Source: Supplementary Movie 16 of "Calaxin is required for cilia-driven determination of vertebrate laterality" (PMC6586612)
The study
The authors knock out Efcab1, the gene for calaxin, a calcium-binding protein associated with the dynein motors of cilia, in mice and zebrafish, and examine cilia, sperm and body laterality.

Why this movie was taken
It is one of a pair on fluid flow at the mouse embryonic node, a region whose cilia-driven flow is important for left-right determination. Movie 15 is taken to be wild type and this one Efcab1−/−; the genotype is inferred from the order in the text, as the caption gives only a number. Single panel, greyscale. Node tissue was excised from an embryo (E7.5 in the matching figure) and mounted with the cilia side up; 1 µm fluorescent beads, the bright dots, were added as flow tracers. The methods give recording at 200 frames per second with a 60× objective; playback speed and the time between the movie's frames are not stated. There is a scale bar without a printed length (the matching figure panels give 10 µm, not confirmed for this movie). No clock or body axes are marked.

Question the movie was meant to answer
How do the beads move at the node of an embryo lacking calaxin, in direction and in speed?

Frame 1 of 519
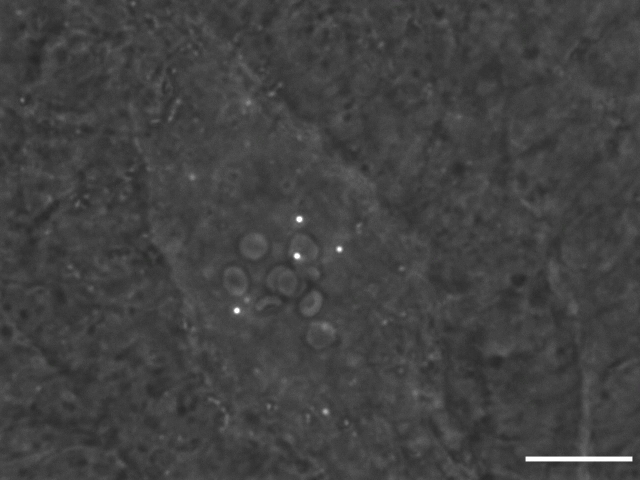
This is the mouse embryonic node, a shallow pit whose floor cells each carry, in wild type, one motile cilium. Dynein arms along the axoneme make these cilia rotate, and their backward tilt turns rotation into a net leftward flow. Sensory cilia on the crown cells around the rim are thought to read that flow, leading to stronger Nodal signalling on the left. Calaxin associates with outer-arm dynein and binds calcium, so losing it could slow rotation, disturb the beat or leave some cilia still. Bead movement tests what flow remains in this tissue, inferred to be Efcab1−/−.

The smoother area between two uneven margins is probably the pit, framed by crown cells. Four bright beads, and a fainter one farther along, lie over it among disc- and cup-shaped cells that look like red blood cells released at dissection, which could serve as extra, bulkier tracers. If they are mouse erythrocytes, about 6 µm across, the scale bar would be nearer 20 than 10 µm. The cilia cannot be made out with confidence. One frame shows no motion, so whether fluid is flowing is still open, and without marked axes left cannot be assigned.

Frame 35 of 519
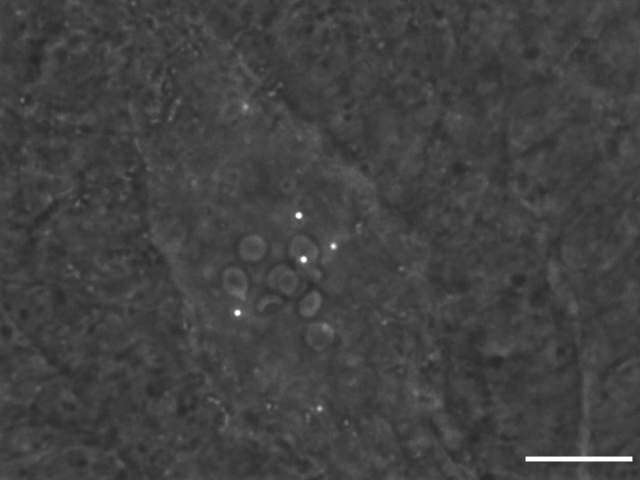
The node is not carrying its tracers along in a shared stream over this stretch. Each bead shifts by about its own width or less, and the directions disagree. The bead overlying a red-cell-like disc and the one nearest the rim start close together yet move toward each other, while the uppermost bead and the one at the opposite side of the cell cluster barely shift. The faint distant bead drifts roughly the same way as the rim bead, so a weak or local current is not excluded.

Small steps with reversals are what thermal jostling gives a 1 µm bead, and the larger disc-like cells, which diffuse less, almost hold their places. Those cells could also be resting on the floor, so they are weak evidence against flow. In wild-type nodes, tilted rotating cilia sweep beads together toward the left. Here the cilia are probably still, weak or poorly coordinated, but none is resolved, and without a frame interval no speed can be given.

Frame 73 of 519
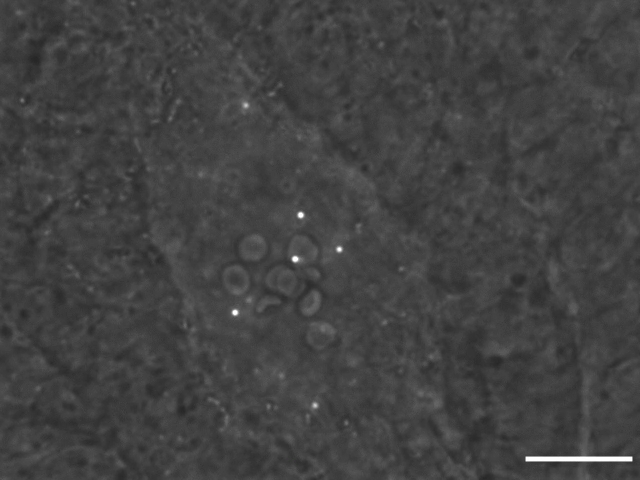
The node still shows no common stream; its tracers wander. The bead over the red-cell-like disc and the one nearest the rim had approached each other, but now separate, each by about a bead width. The distant bead, which earlier moved roughly with the rim bead, keeps drifting the way it was going while the rim bead turns back, so the two now part, weakening the hint of a current shared between them. The other two bright beads barely shift, and several tracks pause or double back, as thermal motion predicts.

The cell beside the bead across the cluster loses its brief teardrop shape. A faint particle, present beside it in the first frame, had overlapped its edge to make the tip and now sits clear of the cell again. The particle lingers within a bead width or two, so nothing strong is sweeping the fluid there.

Coordinated leftward propulsion therefore looks absent or too weak to outrun diffusion here. Whether the cilia are immotile or beat without net thrust remains unresolved, and the calaxin link still rests on the inferred genotype.

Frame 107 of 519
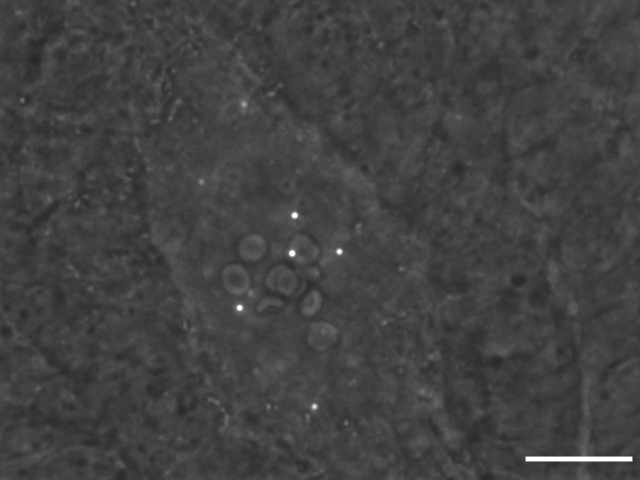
The node's fluid still shows no shared direction. The uppermost bead, which earlier barely moved, now drifts about a bead width toward the opposite margin and then stalls, and the bead over the red-cell-like disc also shifts about a bead width, partly that way and partly along the pit. The bead across the cell cluster creeps the other way. Those opposing drifts could suggest slow circulation around the cluster, but the rim bead, which wanders and ends shifted against that sense, does not fit, and the distant bead only jitters. Independent thermal wandering remains the simpler reading, and such a stall shows why one short run is poor evidence of flow.

Diffusion also acts in depth: one small particle near the far margin gradually sharpens as a bead toward the pit's far end dims, probably as each moves relative to the focal plane. The curved red-cell-like body smooths its outline, perhaps by tilting, while its neighbours nearly hold position.

Any ciliary thrust here therefore stays too weak or disordered to carry these tracers together, though faint residual beating is not excluded.

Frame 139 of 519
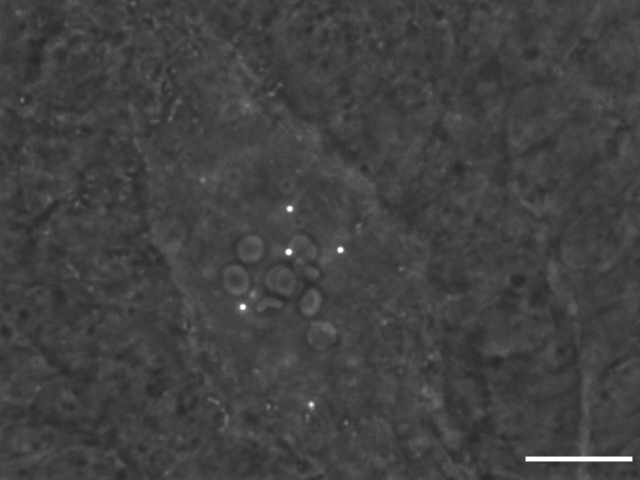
The node's tracers still do not share a sustained stream, though one bead now travels farther. The uppermost bead resumes its drift, moving just over a bead width away from the cell cluster, while the bead across the cluster again creeps the opposite way. That repeats the pattern that hinted at slow circulation, and the red-cell-like disc between them edges in a compatible direction. The distant bead, however, drifts against such a loop, and the rim bead moves out and partly returns.

At first the four beads around the cluster all shift slightly the same way, but they soon diverge. A weak, intermittent current from residual ciliary beating is therefore possible, but chance agreement among a few diffusing beads explains it as well.

The curved cell regains a hooked outline, so its earlier smoothing was probably reversible tilting or flexing. Small particles beyond the uppermost bead blur, consistent with wandering in depth.

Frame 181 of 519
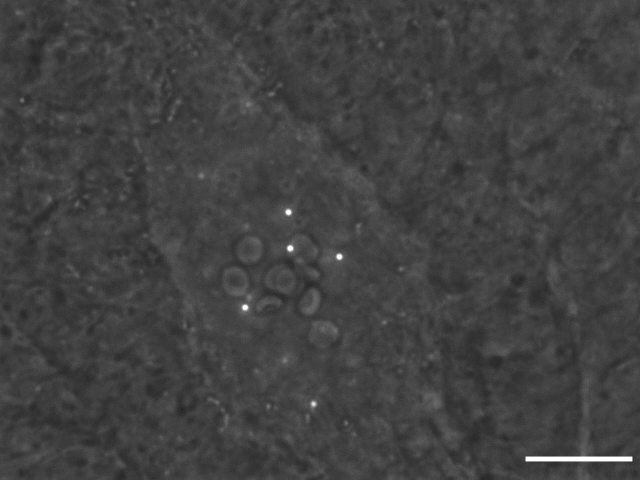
The node's tracers still wander independently, and this stretch does little for the idea of slow circulation around the cell cluster. The uppermost bead abandons its outward drift and edges back toward the cluster, while the bead over the disc moves the other way, so these neighbours converge. The rim bead makes the longest move, just over a bead width along the pit toward the distant bead, swaying outward and back on the way. The bead across the cluster first backs up, then resumes its creep and ends less than half a bead width farther on, so its slow drift is interrupted rather than steady. Any common current would have to change sign between adjacent beads, so thermal motion explains this better than residual ciliary thrust, although weak local stirring remains possible.

The curved red-cell-like body opens from a thin hook into a broader crescent with a visible hollow, as a cup-shaped cell would when it tilts. That favours tilting over flexing and suggests this cell is not firmly stuck down. A faint particle beyond the cluster also sharpens, probably by wandering toward the focal plane.

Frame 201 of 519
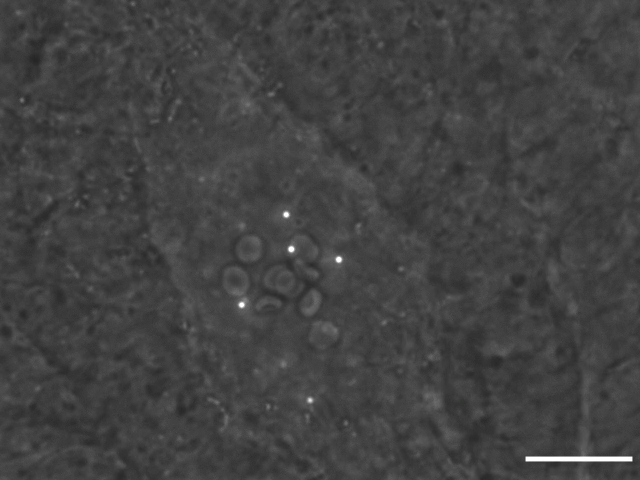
The node's tracers still show no common transport, although two of them briefly agree. The bead across the cell cluster and the distant bead both end about a bead width or less away in nearly the same direction. They get there differently, though: the distant bead creeps steadily, while the other makes much of its sideways shift in a late step. A current carrying both should move them more in parallel, so chance agreement is likelier, though a weak local current is not excluded.

The rim and uppermost beads instead shift along the pit in the opposite sense, the rim bead early and then slightly back, the uppermost mostly late. The bead over the disc stays nearly in place between them, which argues against ciliary thrust acting across the whole pit.

In the middle of the cluster, two overlapping outlines become more offset, probably stacked red cells slipping or tilting, while most neighbours hold position. The distant bead also dims, consistent with drifting out of focus. Whether the cilia beat at all remains unresolved.

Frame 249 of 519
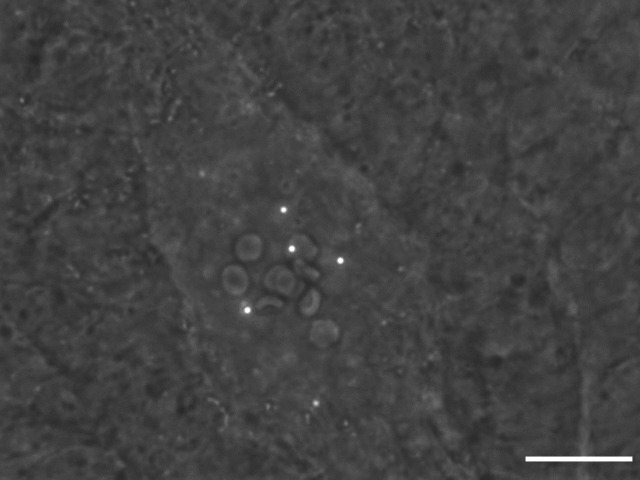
The node still drives no pit-wide stream, but two tracers now agree more convincingly than before. The bead across the cell cluster and the distant bead each travel about a bead width in nearly the same direction, and some of their steps and pauses coincide. That keeps a weak local current, perhaps from residual ciliary beating, in play. The uppermost bead drifts the opposite way, however, and the rim bead and the one over the disc jitter and end close to where they began. The cell lying between the two agreeing beads also stays put, though it may be resting on the floor. With only five tracers, chance alignment of diffusing beads remains a sufficient explanation.

The crescent-shaped cell closes its hollow and returns to a thinner curve, supporting reversible rocking of a cup-shaped red cell. Near the far margin a faint particle sharpens while others around the cluster fade, consistent with wandering in depth.

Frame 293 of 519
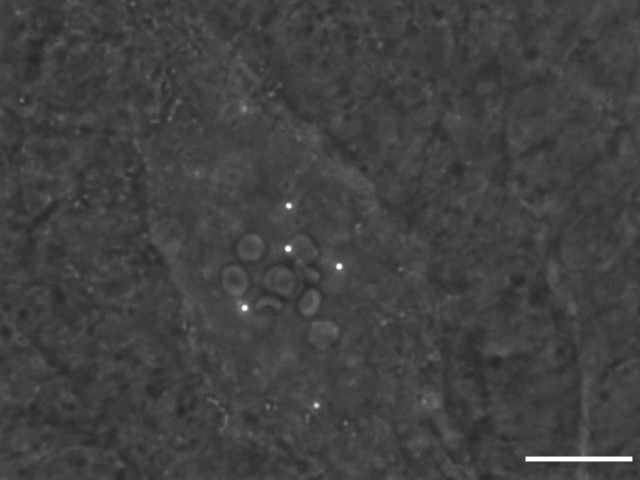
The node's tracers part company again, which weakens the case for even a local current. The bead across the cell cluster and the distant bead, which last agreed, now end with small displacements in opposite directions, and the distant bead retraces most of its sideways excursion. The rim bead shifts early toward the distant bead, about a bead width, and then partly falls back. The uppermost bead first dips and sways one way, then swings back and outward late, travelling farther than its net shift shows. The bead over the disc holds its place until a late sideways step. None ends much beyond a bead width from its start.

Midway through, three of the four beads around the cluster briefly step the same way along the pit while the bead over the disc and the distant one step oppositely, but most of these steps soon stall or partly reverse. Sustained ciliary thrust should keep adding to displacement; diffusion gives such stops and reversals, though intermittent weak stirring is not excluded.

The tapered cell beside the disc looks shorter and rounder, probably by tilting, while most neighbours stay put. Out-of-focus particles near the pit's upper end brighten or fade, consistent with wandering in depth.

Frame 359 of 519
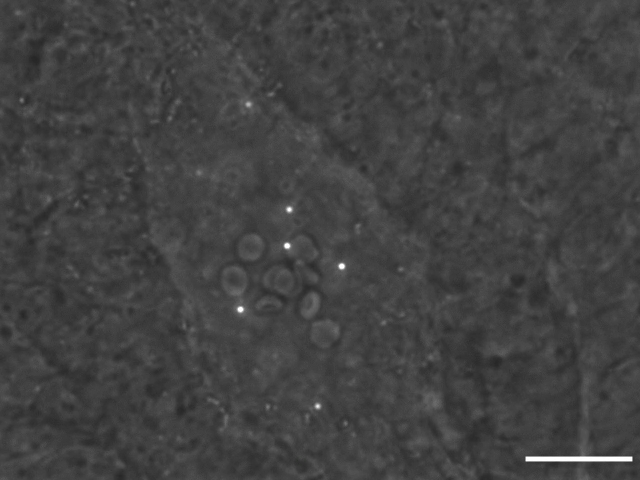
The node still gives its tracers no common direction. The uppermost bead and the one over the disc, close neighbours, mostly hold their spacing and then step toward each other at the end. The rim bead moves outward early and stalls, while the bead across the cell cluster ends displaced the opposite way. All net shifts are about a bead width or less.

That bead and the distant one do share a small excursion along the pit, out and then partly back, so weak shared stirring is not excluded. They separate sideways midway, however, and the reversal leaves little net transport, as diffusion would.

The crescent-shaped cell opens its hollow again, and the tapered cell near the disc regains its narrow outline, supporting reversible tilting of loosely held red cells. Two particles toward the pit's upper end sharpen, consistent with wandering in depth. Directional ciliary thrust therefore remains undetectable here, though the beat itself is still unseen.

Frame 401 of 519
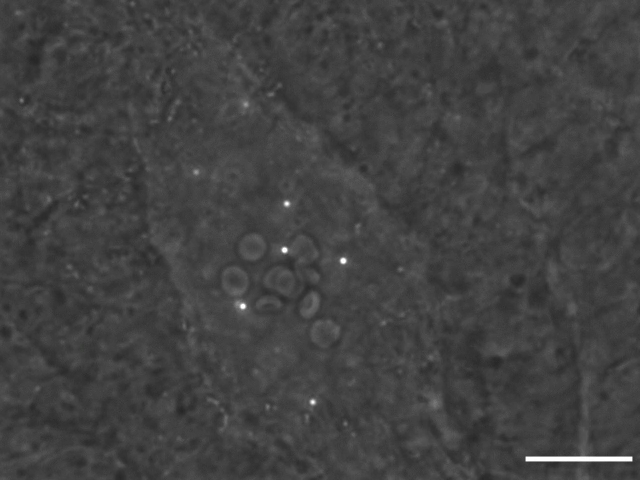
The node gives its tracers their broadest partial agreement in recent stretches, but still no pit-wide stream. Four of the five beads end up to about a bead width farther toward the pit's upper end. They do not get there together: the uppermost bead moves early, by more than a bead width, and then partly falls back, while the rim bead, the distant bead and the one across the cell cluster make most of their shift later. During that later phase the bead beside the disc heads the opposite way, so it and its uppermost neighbour separate after their recent approach.

Weak stirring from residual ciliary beating could bring three beads into line, but it would have to miss or reverse around the bead between them. Independent diffusion remains sufficient.

The faint particle that has lingered between the left-hand red-cell-like body and the bead across the cluster brightens against that bead and slips round its outer side. It is a small tracer or fragment wandering beside the bead, not a new arrival, and a current would have moved the two together or swept it away. The tapered cell beside the disc rounds up again, consistent with reversible tilting, while most other cells hold position. Whether the cilia beat remains unseen.

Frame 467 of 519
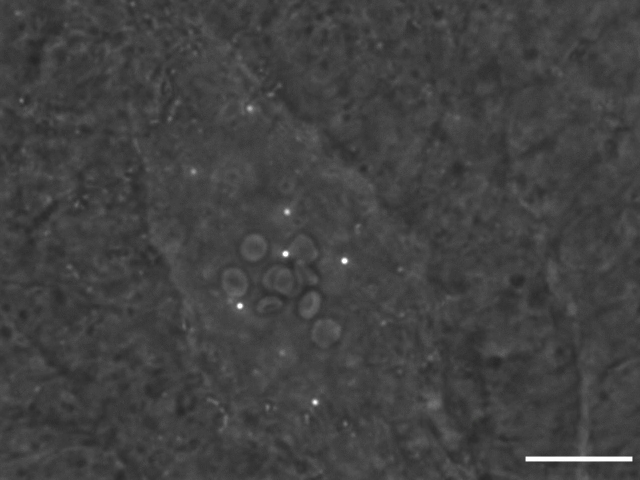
The node still does not drive a shared stream, and part of the last agreement now undoes itself. The uppermost bead reverses, drifting a little over a bead width toward the cell cluster with most of the move late, and the bead beside the disc creeps the same way by less than a bead width. A faint bead near the pit's upper end also shifts partly in that direction.

The rim and distant beads both make sideways excursions and return, while the bead beside the disc wanders oppositely and comes back. The bead across the cluster ends slightly away from the distant one. Thermal motion explains this mixture best, although weak local stirring by residual ciliary beating remains possible.

The uppermost bead softens as a particle emerges below the cluster, consistent with wandering in depth. The faint particle that touched the bead across the cluster dims and separates from it toward the near margin, so two neighbours a bead width apart go their own ways. The tapered red-cell-like body regains its narrow outline, again favouring reversible tilting.

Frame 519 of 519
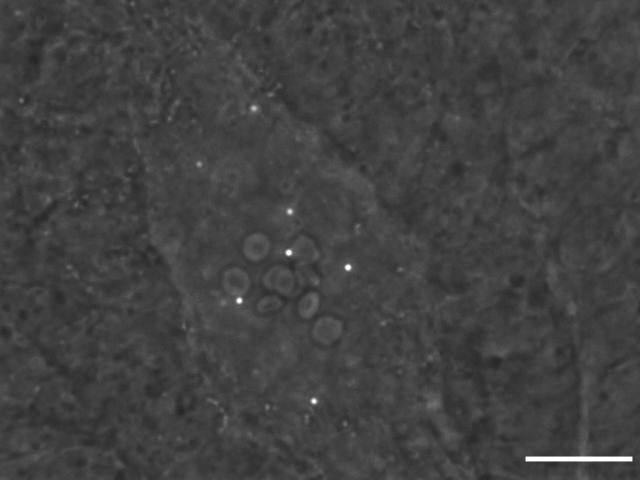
The node ends the movie without a sustained stream, but this stretch gives its best hint of weak shared motion. Most beads around and above the cell cluster edge sideways in one direction by about half to one bead width, and one disc-like cell shifts slightly with them. The faint particle beside the bead across the cluster, however, moves about a bead width the opposite way. Along the pit the beads also disagree: the rim bead moves toward the distant bead, while the bead across the cluster moves the other way early and stalls. With the distant bead nearly still, the pattern resembles a slow circulation, but in the sense opposite to the one hinted at earlier, so it is not a lasting loop. Residual ciliary beating or slow fluid drift in the mount could cause it, but diffusion remains sufficient.

The crescent-shaped cell shows a rounder face, again suggesting tilting.

Overall, the tracers' squared displacement grows in proportion to elapsed frames, as in diffusion, and their average drift is no larger than chance allows. Directional flow is therefore absent or too weak to outrun diffusion. That fits impaired ciliary propulsion without calaxin, but beating is unseen, genotype is inferred, and without a frame interval speed cannot be given.

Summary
In the wild-type node, dynein drives tilted floor cilia to rotate and push fluid leftward, and calaxin associates with these motors. In this tissue, inferred to be Efcab1−/−, the tracers report no such stream. From frame 1 to 107, four of the five bright beads end within about a bead width of their start and the distant one drifts about two, in mixed directions. From 107 to 201, the uppermost and rim beads move apart, and a crescent-shaped, red-cell-like body opens into a cup. The rim bead keeps moving along the pit until about 293, then stalls. By 359, the distant bead has retraced about half of its sideways drift. By 519, the rim bead is about three bead widths from its start, and the other four are one and a half to two and a half, mostly the opposite way along the pit. Most cells hold position. Squared displacement grows linearly with elapsed frames and neighbouring beads' steps are essentially uncorrelated, as in diffusion. The last stretch hints at slow circulation, but in the sense opposite to earlier hints. The cilia themselves are unresolved.

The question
Largely yes for direction: there is none. The average drift of the five beads is within chance, so a shared stream could have moved them at most about three bead widths in 519 frames. In Movie 15, taken as wild type, two beads travel about 11 and 15 bead widths in 379 frames along a common curved path. Those beads also wobble rhythmically about every five to six frames, as expected beside rotating cilia; no bead here does. Not every Movie 15 bead is swept or wobbles, so height above the floor matters, and it is one movie per genotype.

Absolute speed is still uncalibrated. If the Movie 15 wobble is the usual ciliary rotation of about 10 Hz (PMC6124027), frames are nearly 20 ms apart and this movie lasts about 10 s. With a bar near 20 µm, which bead and red-cell sizes both favour, the beads would then diffuse at about 0.25 µm²/s, plausible for 1 µm beads near a surface. Consecutive 200-per-second frames would need about 1 µm²/s, faster than free diffusion in water. Still, ineffective and missing cilia cannot be told apart here; later work cites disrupted nodal cilium formation in this mutant mouse (PMC10139691).

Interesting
The disc- and cup-shaped cells may be maternal erythrocytes released at dissection, since primitive embryonic red cells are nucleated and larger (PMC3904103). Moderately confident; the scale is unconfirmed. Nuclear and embryonic-globin staining would test this.

The rim bead shifts farthest, opposite to most others along the pit. Mount drift is not the cause, because the surrounding tissue moves only about a fifth of a bead width. Chance is enough, though weak recirculation near the margin is possible; low confidence in flow. Many more beads, longer tracking and a cilia-paralysed control would separate steady drift from diffusion.

The crescent-shaped cell alternates between thin curve, cup and oval (107, 201, 519) while the cell beside the disc bead barely moves. One may be loosely held and the other stuck to the floor; the rocking could be thermal or driven by a cilium beneath. Fairly sure of tilting, unsure of cause. High-speed imaging of labelled cilia beneath the cell, before and after dynein inhibition, would test it.

